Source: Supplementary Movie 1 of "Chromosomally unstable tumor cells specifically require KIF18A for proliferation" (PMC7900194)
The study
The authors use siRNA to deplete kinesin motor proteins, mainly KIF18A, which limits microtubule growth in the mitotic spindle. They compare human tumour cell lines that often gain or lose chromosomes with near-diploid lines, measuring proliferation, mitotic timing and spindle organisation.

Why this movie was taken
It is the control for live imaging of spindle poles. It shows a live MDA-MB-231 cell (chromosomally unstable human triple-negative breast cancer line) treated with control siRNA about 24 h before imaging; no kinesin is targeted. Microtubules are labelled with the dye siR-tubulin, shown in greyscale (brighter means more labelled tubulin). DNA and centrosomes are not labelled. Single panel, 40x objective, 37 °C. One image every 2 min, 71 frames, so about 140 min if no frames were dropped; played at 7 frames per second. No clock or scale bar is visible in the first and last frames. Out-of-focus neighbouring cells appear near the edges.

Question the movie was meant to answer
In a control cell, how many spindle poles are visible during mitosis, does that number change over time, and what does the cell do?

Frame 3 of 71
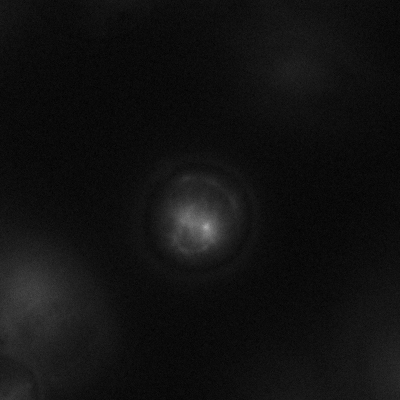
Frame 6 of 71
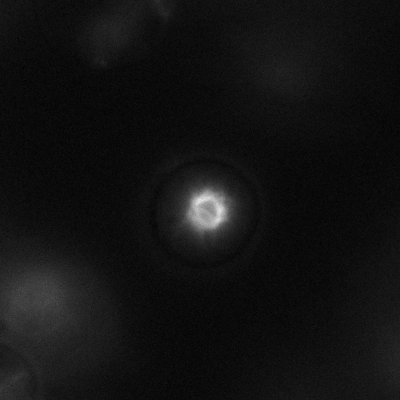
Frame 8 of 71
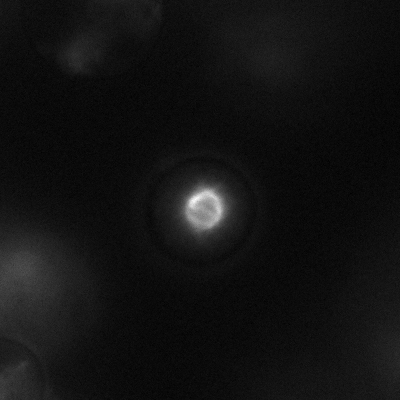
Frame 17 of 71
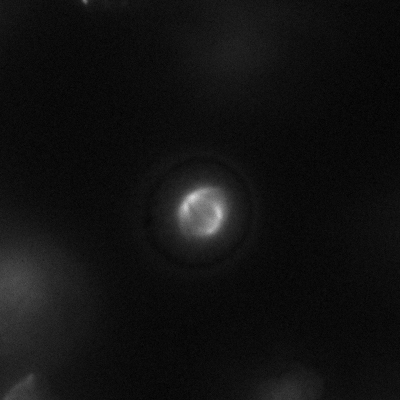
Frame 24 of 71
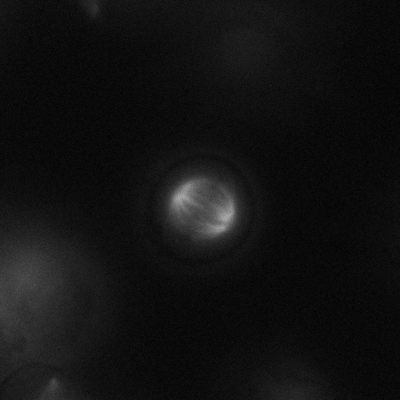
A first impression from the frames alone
The cage widens in two dimensions before it becomes a spindle, so tilting alone may not explain the transition. Seen: the compact cage is smallest around frames 6-8, grows clearly by frames 17-19 while staying round, and becomes a fibre-crossed barrel by frames 21-24. By eye, the early ring is narrower than the later spindle is wide, and the spindle narrows again after about frame 35. Known: a rigid bipolar spindle rotating from end-on to side-on gains projected length but does not change its true width. Inference: tilt may contribute, but the growing ring needs real enlargement, such as late pole separation, radial spreading of kinetochore fibres around chromosomes, or widening of a hollow prometaphase spindle. If the poles were still unseparated, this control cell would have passed through a long collapsed or monopole-like stage of nearly 30 min before resolving to two poles.

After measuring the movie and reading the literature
Young cancer-cell spindle widens before it lengthens
In one control breast cancer cell, the image of the early microtubule ring grows in both directions over about half an hour before a two-pole spindle is clear, which a rigid spindle tipping over in focus would not do, although a shift of focus and the true cause remain untested.

What is missing comes first: there is one control cell, one focal plane, and no label for poles or DNA. The cause of the change is therefore untested.

When this MDA-MB-231 cell enters mitosis, its microtubules condense by frame 5 into a small hollow ring with short radial fibres. The first reader proposed that the ring enlarges before becoming a spindle. In this 1 of 1 control cell the image does. The Otsu minor axis rises from 43 px at frames 6-8 to 52 at 17-19, when the outline is still nearly round, and 55 at 20-25. The narrowest gradient width goes from 35.5 to 52.5-55 px. Width begins rising by frames 9-14; most lengthening follows frame 17. Later slimming is weaker and depends on the measure.

Saturation, changing total signal and a changing cell outline do not explain it. Heavy blur of the ring gives only 39.5 and 49 px on the two measures. Against the reading, a fixed-fraction contour and the second moment change little, and edge steepness falls later in two analyses although not in the third.

A simulated rigid spindle focused at its centre keeps its projected width at every tilt. But focused 3-5 um off its equator, an end-on spindle looks as small as the observed ring. A spindle thin enough to match late metaphase cannot give the 55-57 px mid-stage, and a thicker one predicts more haze and softer edges than seen. The simulated edges are sharper than real ones, so this is evidence, not exclusion.

In other movies, 2 of 3 testable cells widen, all KIF18A-depleted. Movie 2 goes from 43 to 50 px at nearly constant edge length, with noisy alternative measures. Movie 4 goes from 34 to 46 px but soon splits its poles. Movie 6 lengthens without widening. Widening is thus neither universal nor shown in a second control.

My reading is a compact rosette-stage spindle seen nearly end-on that fills out and bipolarises while perhaps turning into the plane. A 30-minute monopole is not shown; the centre is dark, but poles are unlabelled.

Fig. 4 and the passages read use the movie only as bipolar division and report no width or tilt; other figures were not opened. The nearest opened paper describes the rosette stage by chromosomes, and late elongation is known to vary. What remains new is one cell's width curve, needing 3D imaging of many control cells.

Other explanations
1. Rigid spindle tilting, focused at its centre: fails in the forward model. About 0.05.

2. Rigid tilt plus focus 3-5 um off the equator: the model gives 34-38 px for W=44-52 end-on and so can reproduce the early ring. For W=44 its halo (0.11-0.17 to 4 um offset) is near that observed (0.17-0.21), but W=44 cannot give 55-57 px mid-stage. For W=52 the halo should be about 0.23-0.26 with softer edges, while ring edges are as sharp as or sharper than later. The model's absolute edges are about 1.5-2 times steeper than the real ones, so this test is not decisive. Sole cause about 0.25.

3. Blur or thresholding: too small as sole cause, but it probably affects amplitude. About 0.05.

4. Unseparated poles for about 30 min: not excluded, poles unlabelled. Against: dark centre at frames 5-8 and no single convergent focus after frame 4. About 0.15.

5. A flattened spindle rolling about its own axis: not testable in one plane. About 0.1.

Rivals 4 and 5 can coexist with widening of the image, so these do not sum to one.

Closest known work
Nearest opened: PMC5832872 (passages), Itoh 2018: phases NEBD, prometaphase rosette, congression, equatorial ring, bi-orientation. Same: compact early stage with chromosomes outside the nascent spindle, later incorporated. Differs: chromosome and kinetochore based; no spindle-width time course in the passages seen.

PMC13258745 (passages): spindle elongation may occur before or after nuclear breakdown, varying between lines and cells; pole distance plotted. Differs: U2OS and length, not width.

PMC9101661 (passages): review on prometaphase spindle elongation and on unseparated centrosomes at breakdown. No width data seen.

PMC2719800 (listing only): multipolar spindles in CIN cells, a different route.

Left as new: only a single-cell width curve with possible overshoot. Work on hollow early spindles that I remember was not found by search and so not compared.

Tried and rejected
First radial-profile script failed. Ridge-to-ridge width was uninformative across the spindle. Fixed 50% contour split the spindle in frames 23, 30 and 49 and responds to peak brightness, though it showed little widening and is reported. First cell-outline fit hit its search limit and was redone. Automatic edge widths in Movies 2, 4 and 6 were unstable, so Otsu axes were preferred; this choice was made after seeing the instability. Pixel size was not calibrated.

